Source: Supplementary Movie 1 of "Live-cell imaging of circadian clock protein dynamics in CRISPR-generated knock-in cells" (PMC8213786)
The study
The authors use CRISPR to insert fluorescent tags into the genes for the circadian clock proteins PER2 and CRY1 in human cell lines, so that the proteins are made from their own promoters, and follow them in single living cells.

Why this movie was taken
It follows CRY1 in one U-2 OS (human osteosarcoma) knock-in cell. Both CRY1 alleles carry the green fluorescent protein mClover3 at the C-terminal end, so green reports CRY1 fusion protein. Overall signals from these tagged proteins are low, and cells also show punctate auto-fluorescence around the nucleus. Clocks were synchronised with a 30 min dexamethasone treatment; there is no other treatment. Widefield fluorescence, one panel, cropped around the nucleus of a single cell; one frame per hour, with the hours after synchronisation printed top left (2 h to 72 h). No scale bar is visible in the frames supplied.

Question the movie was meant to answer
Where is the CRY1 signal in a single living cell, and does its level or location change over three days after synchronisation?

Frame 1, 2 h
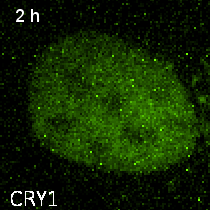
This osteosarcoma cell runs its own circadian clock, a delayed negative feedback loop. From other work, CLOCK:BMAL1 activates the PER and CRY genes; PER and CRY proteins then accumulate, enter the nucleus and repress CLOCK:BMAL1. Repression lifts as they are degraded, CRY1 largely through the ubiquitin ligase FBXL3, giving a cycle of about a day. CRY1 is the strong, late repressor, able to sit on CLOCK:BMAL1 on DNA even after PER has declined. Dexamethasone, acting through the glucocorticoid receptor, induces PER genes and so sets cells to a common phase. Because both CRY1 alleles carry mClover3, the signal should report the cell's CRY1 pool, the balance of synthesis and degradation, and the movie asks whether that pool rises, falls or relocates.

At 2 h the nucleus already holds CRY1, spread through the nucleoplasm, while the surrounding cytoplasm is close to background. This CRY1 was probably mostly made before the reset, since two hours leaves little time for new protein to build up. Several dark patches inside the nucleus are probably nucleoli, from which CRY1 is largely excluded. Faint blobs just outside the nucleus fit perinuclear auto-fluorescence better than cytoplasmic CRY1. One frame cannot say whether the level is rising or falling.

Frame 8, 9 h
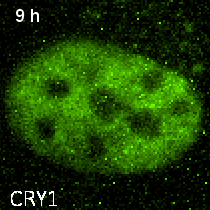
CRY1 is now accumulating in the nucleus: its synthesis, or its protection from degradation, has overtaken its loss. The rise is delayed. The nuclear signal stays flat or dips slightly through about 4 to 6 h, then climbs, most steeply from 7 to 9 h. The early low fits leftover CRY1 being degraded while little new protein replaces it, as suggested at 2 h. The climb probably reflects renewed CRY1 transcription and translation. In other work CRY1 expression lags PER because of its particular mix of promoter and intronic elements, and this lag helps set a cycle of about a day.

The nucleus is no smaller than at 2 h, so compaction does not explain the gain. The cytoplasm stays near background, so there is no sign of a cytoplasmic store emptying inward; new CRY1 is probably imported soon after it is made. The likely nucleoli stand out more as CRY1 fills the nucleoplasm around them, though better focus may contribute.

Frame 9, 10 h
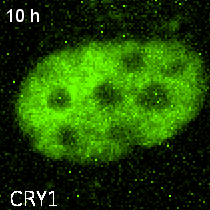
CRY1 keeps building up in the nucleus: its supply still exceeds its loss, so the climb that began around 7 h has not levelled off. The nucleoplasm is clearly brighter than an hour ago, while the cytoplasm stays near background, which again fits prompt import of new protein. The nuclear outline is slightly smaller this time, so modest compaction or a changed tilt could add to the gain. The brightest zone has also moved to the opposite end of the nucleus. In widefield that probably reflects a change in nuclear thickness or tilt more than CRY1 gathering at one site.

The nucleus has turned by roughly 20 degrees, and the CRY1-poor patches have turned with it, largely keeping their arrangement. They are therefore stable nuclear structures, which strengthens the case for nucleoli. In other cells, cytoskeletal forces on the nuclear envelope rotate the nucleus; nothing here links the turn to the clock.

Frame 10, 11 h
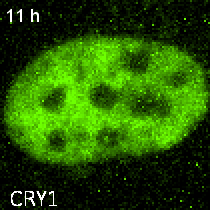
The cell is still adding to its nuclear CRY1 pool, even though the nucleoplasm brightens only slightly this hour. The nucleus has spread to an outline roughly 10–20% larger and has filled out the shallow dent on its lower edge. Spreading alone should dilute a fixed pool or thin the layer seen in widefield, yet the signal holds or rises, especially at the end that was dimmer at 10 h. Total CRY1 has therefore probably increased, with synthesis and import still ahead of degradation. Compaction, raised as a possible contributor at 10 h, cannot account for the level now, though a focus change could still affect it.

CRY1 is also more evenly spread, which supports reading the earlier bright zone as nuclear shape or tilt rather than a CRY1 gathering site. The likely nucleoli keep their arrangement and still exclude CRY1, and the cytoplasm stays near background. One hour cannot show whether the climb is slowing toward a peak.

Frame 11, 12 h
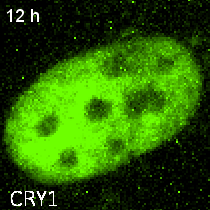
The cell's nuclear CRY1 pool is probably still growing, with supply ahead of degradation, but this hour's gain is very uneven. One half of the nucleus brightens strongly, reaching the display ceiling between its nucleoli, while the far end holds steady or dims slightly. The outline area is about the same as at 11 h, so overall compaction does not explain the gain.

The nucleus has turned by another 20 degrees or so, carrying the likely nucleoli with it. It has probably tilted or changed thickness as well, stacking more nucleoplasm under each point of the bright half. The nucleoli there look hazier inside, as expected if more CRY1 lies above and below them. Because soluble nuclear proteins usually mix within seconds to minutes, a lasting CRY1 gradient is less likely, though a focus change is possible. The even spread at 11 h was therefore temporary, and the bright half overstates the hourly rise. The cytoplasm stays near background.

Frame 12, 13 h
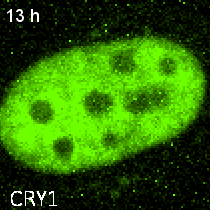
The cell now holds a large nuclear CRY1 pool, and its total has probably held steady or risen a little further. The end that was dim at 12 h has brightened clearly, while the bright half has eased only slightly from the display ceiling. The outline area is about the same or slightly larger, so compaction does not explain the gain. Because parts of the nucleoplasm are at that ceiling, the size of the rise, or an approaching peak, cannot be judged.

The nucleus has swung back by roughly 10 degrees, against the turn seen at 12 h, and has probably levelled out, since the likely nucleoli at both ends now have rounder, crisper edges; better focus could contribute. The uneven CRY1 at 12 h lasted only about an hour, which supports tilt or thickness as its cause and weakens the idea of a gathering site. The nucleoli keep their arrangement, and the cytoplasm stays near background apart from faint perinuclear blobs, probably auto-fluorescence.

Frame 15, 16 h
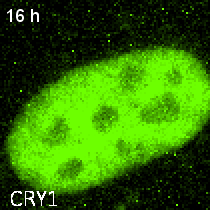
The cell is still enlarging its nuclear CRY1 pool at 16 h, so synthesis and import probably still outpace FBXL3-driven degradation. From 13 to 16 h, the share of the nucleus at the display ceiling about doubles, from scattered zones to roughly a third of its area. The nucleoli offer a check because they remain below that ceiling: their interiors brighten from 14 to 16 h, as expected if more CRY1 lies above and below them. They also lose their crisp, round outlines, so focus or thickness contributes, and CRY1 entering nucleoli is not required. The nucleus has become slightly narrower, so modest compaction may add to the signal.

The one-sided dimness at 15 h largely fades by 16 h, though the nucleus turns only about 5 degrees. A change in tilt or thickness is still likelier than a CRY1 gathering site. The cytoplasm stays near background. No peak is evident, though saturation could hide slowing. In other work CRY1 peaks about 6 h after PER2 in brain clock neurons (PMC12218236), extending repression of CLOCK:BMAL1; this sustained rise fits that late role but does not show repression itself.

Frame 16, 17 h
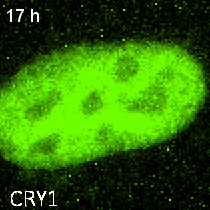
The cell keeps a high nuclear CRY1 pool, but this hour gives no clear sign that it is still growing: synthesis and import may now be close to balancing degradation. Nucleoplasm at the display ceiling has drawn back from the margins toward a broad central band, and the flank that has bulged outward is the dimmest. That flank is probably thinner where the nucleus has spread or tilted, so local loss of CRY1 is not needed to explain it. A small overall decline is possible, but saturation in the centre hides it, and one hour cannot mark a peak.

The nucleus has swung back by roughly 10 degrees with its likely nucleoli in the same order. Several look more elongated or hazier, which fits a changed tilt or focus better than nucleolar remodelling, and they still hold less CRY1 than their surroundings. The cytoplasm stays near background, so the dimmer margins come with no visible export of CRY1.

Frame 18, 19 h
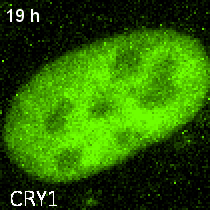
The cell's nuclear CRY1 pool has probably passed its first crest, around 16 to 17 h, and begun to shrink: degradation now seems to outpace synthesis and import. Nucleoplasm at the display ceiling retreats at 18 h and again at 19 h, leaving mainly a band along one long side. The likely nucleoli, which stay below that ceiling, are also mostly darker by 19 h, so there is less CRY1 signal above and below them. Their edges have blurred, but blur alone should fill them in rather than darken them.

The nucleus has turned by roughly another 15 degrees and may have spread slightly, so thinning or defocus could exaggerate the fall. The cytoplasm gains no matching signal, which favours breakdown, probably by nuclear FBXL3, over export. CRY1 repressing its own gene through CLOCK:BMAL1 may also be cutting supply, but the movie does not show transcription. Much CRY1 remains, so any release from repression would be only beginning.

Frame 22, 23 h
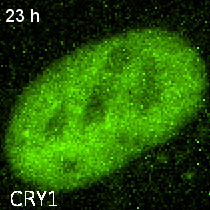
The cell is now clearly drawing down its nuclear CRY1 pool, with loss exceeding synthesis and import, which confirms the crest near 16 to 17 h. The fall is visible by 20 and 21 h, nearly pauses at 22 h and resumes by 23 h. Almost no nucleoplasm now reaches the display ceiling, so saturation no longer hides the trend. The nuclear outline is similar or only slightly broader, so spreading alone is unlikely to account for it. Bleaching may contribute, but hourly imaging did not prevent the earlier rise.

The dimming is spread across the nucleus and the cytoplasm stays near background, which again favours breakdown in place over export. CRY1 still fills the nucleoplasm and is low in the likely nucleoli, so the level changes without relocation. The slow decline probably combines FBXL3-driven turnover with reduced, not absent, synthesis. Considerable CRY1 remains, so repression of CLOCK:BMAL1 may be weakening but need not have ended.

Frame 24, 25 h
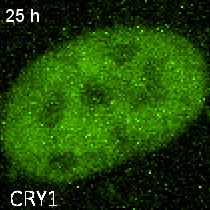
The cell keeps draining its nuclear CRY1 pool, with breakdown still ahead of synthesis and import. Most of the fall comes between 23 and 24 h, with a smaller step by 25 h. The nucleus also broadens, its outline growing by perhaps a tenth. Spreading thins the nucleoplasm and so exaggerates the dimming, but the drop looks larger than that growth, so net CRY1 loss is still the better reading. Two hourly steps cannot show that loss is slowing.

The flank that was brightest at 23 h loses most, leaving CRY1 more evenly spread at 25 h. Flattening of a thicker or tilted region probably explains this better than local degradation. The likely nucleoli keep their arrangement and remain CRY1-poor, and the cytoplasm gains no matching signal, again arguing against export. As this late repressor declines, CLOCK:BMAL1 is probably being freed, allowing a new round of clock-gene transcription, but the movie does not report that activity.

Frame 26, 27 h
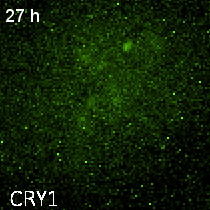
The cell has lost its nuclear store of CRY1 within an hour, most likely because it has entered mitosis and its nuclear envelope has broken down. At 26 h the nucleus was still large and sharply bounded, only modestly dimmer and mainly at one end, with CRY1-poor nucleoli visible. By 27 h the nuclear edge and nucleoli are gone, leaving a faint haze that extends past the old nuclear border, where the cytoplasm had been near background. CRY1 spreading through the whole cell explains both changes.

Clock-driven degradation alone fits poorly: the earlier decline took many hours, and it would not remove the boundary or raise the signal outside it. Small blobs, probably auto-fluorescence, now lie where the nucleus was, as expected if the barrier has gone. No chromosomes are labelled, so a focus or tracking failure remains possible; two daughter nuclei regaining CRY1 would support division. The broadening at 25 h may therefore partly reflect growth before mitosis.

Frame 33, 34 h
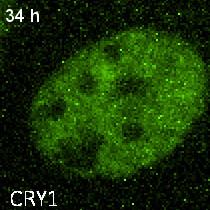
The cell has begun a second round of CRY1 accumulation, now very probably as one of two daughters, with synthesis and import again exceeding degradation. The nucleus that reforms by 28 h covers only about 60% of the area seen at 26 h and holds a little over a third of its CRY1 signal, and its likely nucleoli no longer match the earlier pattern. A passing loss of focus would have returned the same nucleus with the same nucleoli, so this strengthens the mitosis reading at 27 h. The sister is not identifiable and probably lies outside the crop. Division shares the pool between daughters, so the fall across 27 h is partly partition rather than breakdown.

CRY1 in the new nucleus stays low through about 30 h, then climbs by 32 h and clearly by 34 h. The outline grows by perhaps a fifth between 28 and 34 h, as expected of a daughter nucleus in early G1, so compaction cannot explain the gain. The first climb began near 7 h, so this one follows about a day later, as expected if CLOCK:BMAL1 has been released and is driving clock genes again; one repeat cannot fix the period. CRY1 has returned to the nucleoplasm, is low in the likely nucleoli, and leaves the cytoplasm near background.

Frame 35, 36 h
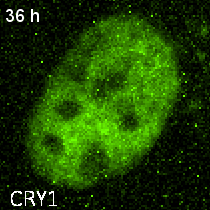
The cell is still rebuilding its nuclear CRY1 pool: synthesis and import stay ahead of degradation through the second climb. The nucleoplasm brightens at 35 h, mainly at one end; by 36 h that end has eased and the opposite end has caught up, with a bright zone between its nucleoli. Both ends are brighter than at 34 h, so CRY1 has probably risen overall. The nucleus is somewhat narrower, however, and modest compaction or thickening may add to the gain.

The two ends even out within an hour, while the nucleus turns about 20 degrees to 35 h and less than 10 more by 36 h, again favouring tilt or thickness over a CRY1 gathering site. The likely nucleoli turn with it in the same order and remain CRY1-poor. The cytoplasm stays near background apart from faint blobs, probably auto-fluorescence, so new CRY1 is probably still imported promptly. This climb comes about a day after the one at 9–12 h, consistent with a circadian rhythm, but no second crest is evident yet.

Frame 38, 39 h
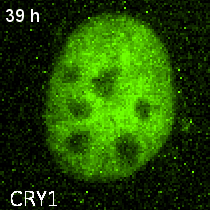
The cell keeps enlarging its nuclear CRY1 pool, with synthesis and import still ahead of degradation well into the second climb. CRY1 rises at each hour, by about a tenth at 37 h and again at 38 h and by less at 39 h, when small patches of nucleoplasm between the nucleoli reach the display ceiling. The nuclear outline has rounded and shrunk by perhaps a tenth, so compaction or thickening probably adds to the gain without fully explaining it. A comparable brightness came at 10–11 h, so this climb reaches it about 28 h later. That may mean a cycle longer than a day, or a slower rise after division.

The nucleus rocks back slightly at 37 h, then turns the other way for a net 20 degrees or so, and the nucleoli keep their order. One two-lobed nucleolus looks rounder by 38 h. Nucleolar lobes can coalesce like droplets, but tilt explains this as well. The cytoplasm stays near background, so CRY1 changes in level, not location.

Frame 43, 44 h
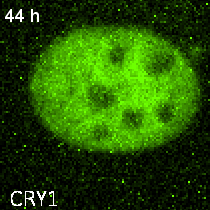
The cell now brings its second round of CRY1 accumulation to a crest or plateau, with synthesis and import close to balancing degradation. Nuclear CRY1 changes little at 40 h, rises modestly to its brightest around 42 to 43 h, then eases slightly at 44 h, too small a dip to call a decline. The nuclear area stays similar, so neither compaction nor spreading explains the plateau. This crest comes about 26 h after the first, supporting a circadian cycle. The crest is lower: its brightness is about a quarter below that at 16 h, and the whole nucleus, smaller since the probable division, holds about 60% of the earlier signal. Sharing of the pool between daughters probably contributes to the smaller total; damping, bleaching or a changed nuclear thickness could lower the brightness.

The nucleus rotates by roughly 100 degrees, about half of that between 40 and 41 h, carrying its six likely nucleoli in the same order. The cytoskeleton probably drives this turn; CRY1 level barely changes with it, so no clock link is evident. CRY1 remains nucleoplasmic and the cytoplasm near background.

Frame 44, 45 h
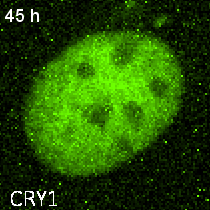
The cell holds its nuclear CRY1 close to the second-crest level, so synthesis and import still roughly balance degradation. Overall nucleoplasmic brightness and nuclear area change little from 44 h, and the slight easing at 44 h has not become a clear decline.

The main event is mechanical: the nucleus turns by roughly 35–40 degrees, carrying its six likely nucleoli in the same order, probably through cytoskeletal forces on its envelope. One nucleolus now lies against the flattened, slightly notched margin. It may sit beneath a local indentation, but a small tilt could give the same view.

The brightest nucleoplasm stays among the same nucleoli and turns with them. Unlike the bright zones that switched ends earlier, it probably marks a lasting thicker region of the nucleus, although local CRY1 retention cannot be excluded. The cytoplasm stays near background apart from faint blobs beside the nucleus, probably auto-fluorescence, so there is no sign of CRY1 export.

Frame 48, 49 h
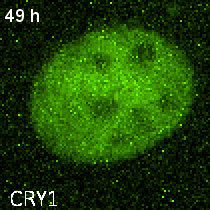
The cell has left its second crest and begun drawing down nuclear CRY1 again, with loss now exceeding synthesis and import. The nucleoplasm dims slightly by 46 h, more clearly by 47 h and further by 49 h, when almost none reaches the display ceiling. Nuclear area changes little, so spreading is unlikely to explain it, although thinning or focus could add. The first fall began about 28 h earlier, near 18 h, so a second decline supports a roughly daily rhythm. FBXL3-driven turnover with reduced synthesis remains the probable cause. The cytoplasm stays near background, giving no sign of export.

The nucleus now rocks back and forth by some 20–30 degrees instead of turning one way, carrying the same six likely nucleoli, while CRY1 keeps falling. The bright zone I called lasting at 45 h largely evens out by 47 h and is only faint at 49 h, so it was probably another temporary effect of nuclear shape or tilt.

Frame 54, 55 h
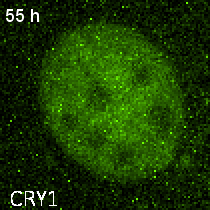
The cell keeps drawing down its nuclear CRY1, but the fall is slowing as the pool approaches its second trough. The nucleoplasm dims steadily from 49 to 53 h, then changes little to 55 h. Nuclear area stays similar, so spreading does not explain the loss, though bleaching may contribute. Slower loss is expected as the pool shrinks if FBXL3-driven turnover removes a fixed fraction per hour. Some new synthesis may also be starting to offset it, but no rise is visible. The first low came near 28–30 h, so a low around 53–55 h would again fit a cycle of about a day. This fall crosses no division, so breakdown rather than sharing between daughters must account for it.

Signal outside the nucleus creeps up evenly across the field, which looks like rising background rather than CRY1 leaving the nucleus, so breakdown in place still fits better than export. The nucleus turns by roughly 150 degrees up to 53 h, about half of it between 51 and 52 h, then swings back by some 70 degrees by 55 h. The likely nucleoli keep their order, and CRY1 does not jump with the turns, so nuclear rotation and CRY1 level again appear unlinked.

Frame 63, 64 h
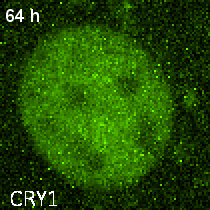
The cell has passed its second CRY1 trough, near 53 to 55 h, and begun a third, much shallower accumulation, with synthesis and import again slightly ahead of degradation. The nucleoplasm brightens by 56 h and up to 58 h, then holds a plateau, with only a slight further step at 64 h. Background rises across the field at the same time and accounts for about half of the apparent gain; above that background the nucleus brightens by only 15–20%, nearly all of it by 58 h. The nuclear outline grows by perhaps a tenth, so compaction cannot explain the gain and total CRY1 rises somewhat more than its brightness. This upturn comes about 25 h after the second, supporting renewed CLOCK:BMAL1-driven transcription. CRY1 stays well below its earlier crests; damping, bleaching or dilution in the larger nucleus could limit the climb.

The nucleus swings by roughly 90–100 degrees between 56 and 58 h, then largely returns by 64 h, carrying its likely nucleoli. They look hazier late on, probably from focus or tilt. CRY1 remains nucleoplasmic, and no extra signal gathers in the cytoplasm beyond faint blobs, probably auto-fluorescence.

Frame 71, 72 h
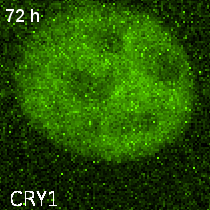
The cell keeps a modest nuclear CRY1 pool near a plateau, so synthesis and import roughly balance degradation. The nucleoplasm holds to about 66 h, dips by some 15% above background at 68 and 69 h, then recovers by 72 h to its 66 h brightness, not beyond it. The nuclear outline also grows by about 15%, so the total CRY1 in the nucleus probably still edges up while its concentration stays flat. The dip could be a weak, early third decline cut short, or a change in focus or thickness as the nucleus spreads; no clear third crest can be named. Damping of the clock, bleaching or dilution in a larger nucleus could each flatten this cycle.

The nucleus turns by roughly 40–50 degrees, more than half of it between 71 and 72 h, carrying its likely nucleoli in the same order.

Over three days, nuclear CRY1 rises and falls twice, with crests about 26 h apart, then makes a third, much smaller rise. Apart from its brief dispersal at 27 h, probably during division, CRY1 stays nucleoplasmic, so its rhythm is one of level, probably set by rhythmic synthesis against turnover, rather than shuttling between compartments.

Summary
From other work, CLOCK:BMAL1 activates the PER and CRY genes, and their proteins return to the nucleus to repress it until they are degraded, giving a cycle of about a day. CRY1 is the strong, late repressor, able to hold CLOCK:BMAL1 without PER (PMC7064333), and is removed largely through FBXL3.

After dexamethasone synchronisation, this cell kept a small nuclear CRY1 pool that was flat or slightly falling to about 6 h. Supply then overtook loss: CRY1 climbed from about 7 h, was high by 13 h and crested near 16–17 h. It declined from 18 h through 26 h. At 27 h the nuclear edge vanished and CRY1 spread into a faint haze, and at 28 h a much smaller nucleus stood in its place, so the cell very probably divided, sharing its remaining CRY1. The daughter's CRY1 stayed low to about 30 h, climbed to a lower crest near 42–43 h and fell to a trough near 53–55 h. A third rise was small, essentially complete by 58 h, and then nearly level, with a dip at 68–69 h.

Signal outside the nucleus did not rise to match the losses of nuclear CRY1, apart from the haze at 27 h, so breakdown in place, probably with rhythmic synthesis, explains the cycle better than export. The movie shows neither transcription nor degradation directly.

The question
CRY1 is nucleoplasmic throughout interphase (2, 13, 25, 44 and 72 h), low in the likely nucleoli, with cytoplasm near background; faint perinuclear blobs are probably auto-fluorescence. Its level changes strongly: low at 2 h, high at 13 h, lower by 25 h, high again at 44 h, modest at 72 h. Its location does not visibly cycle; the one dispersal, at 27 h, fits nuclear envelope breakdown.

The movie answers location clearly, although weak cytoplasmic CRY1 could be lost in a background that creeps up over three days. It answers level partly. Two rises and falls, with crests about 26 h and troughs about 25 h apart, support a circadian rhythm. Display saturation near the first crest, the division, nuclear shape, focus and possible bleaching limit amplitude, and one cell cannot fix the period.

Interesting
1. The probable division falls on the falling limb of CRY1, about 10 h after its crest, and the next climb still begins about a day after the first. I am fairly confident of division: the new nucleus has about 60% of the area and just over a third of the CRY1 signal of the old one, with a new set of nucleoli. The paper's CRY1-mScarlet-I cell shows the same haze and smaller nucleus twice. In dividing mouse fibroblasts, mitosis keeps a fixed phase to the clock (PMC4299496); one division here cannot test that. A histone marker and a wider field following both sisters would show whether division halves CRY1 or shifts its phase.

2. The nucleus rotates repeatedly, by roughly 150 degrees between 49 and 53 h, with its likely nucleoli keeping their order. I am confident of the turning, but not of its cause; cytoskeletal motors pulling on the envelope are likely. Inhibit dynein or disrupt LINC complexes while imaging a nuclear marker, and test whether rotation varies with CRY1 phase.

3. The third rise is weak and flat-topped, in a nucleus that grows by about a quarter from 55 to 72 h. Clock damping, dilution by growth and bleaching are all possible; confidence in any one is low. Measure integrated CRY1 in 3D with a stable nuclear reference, vary light dose and resynchronise cells late.

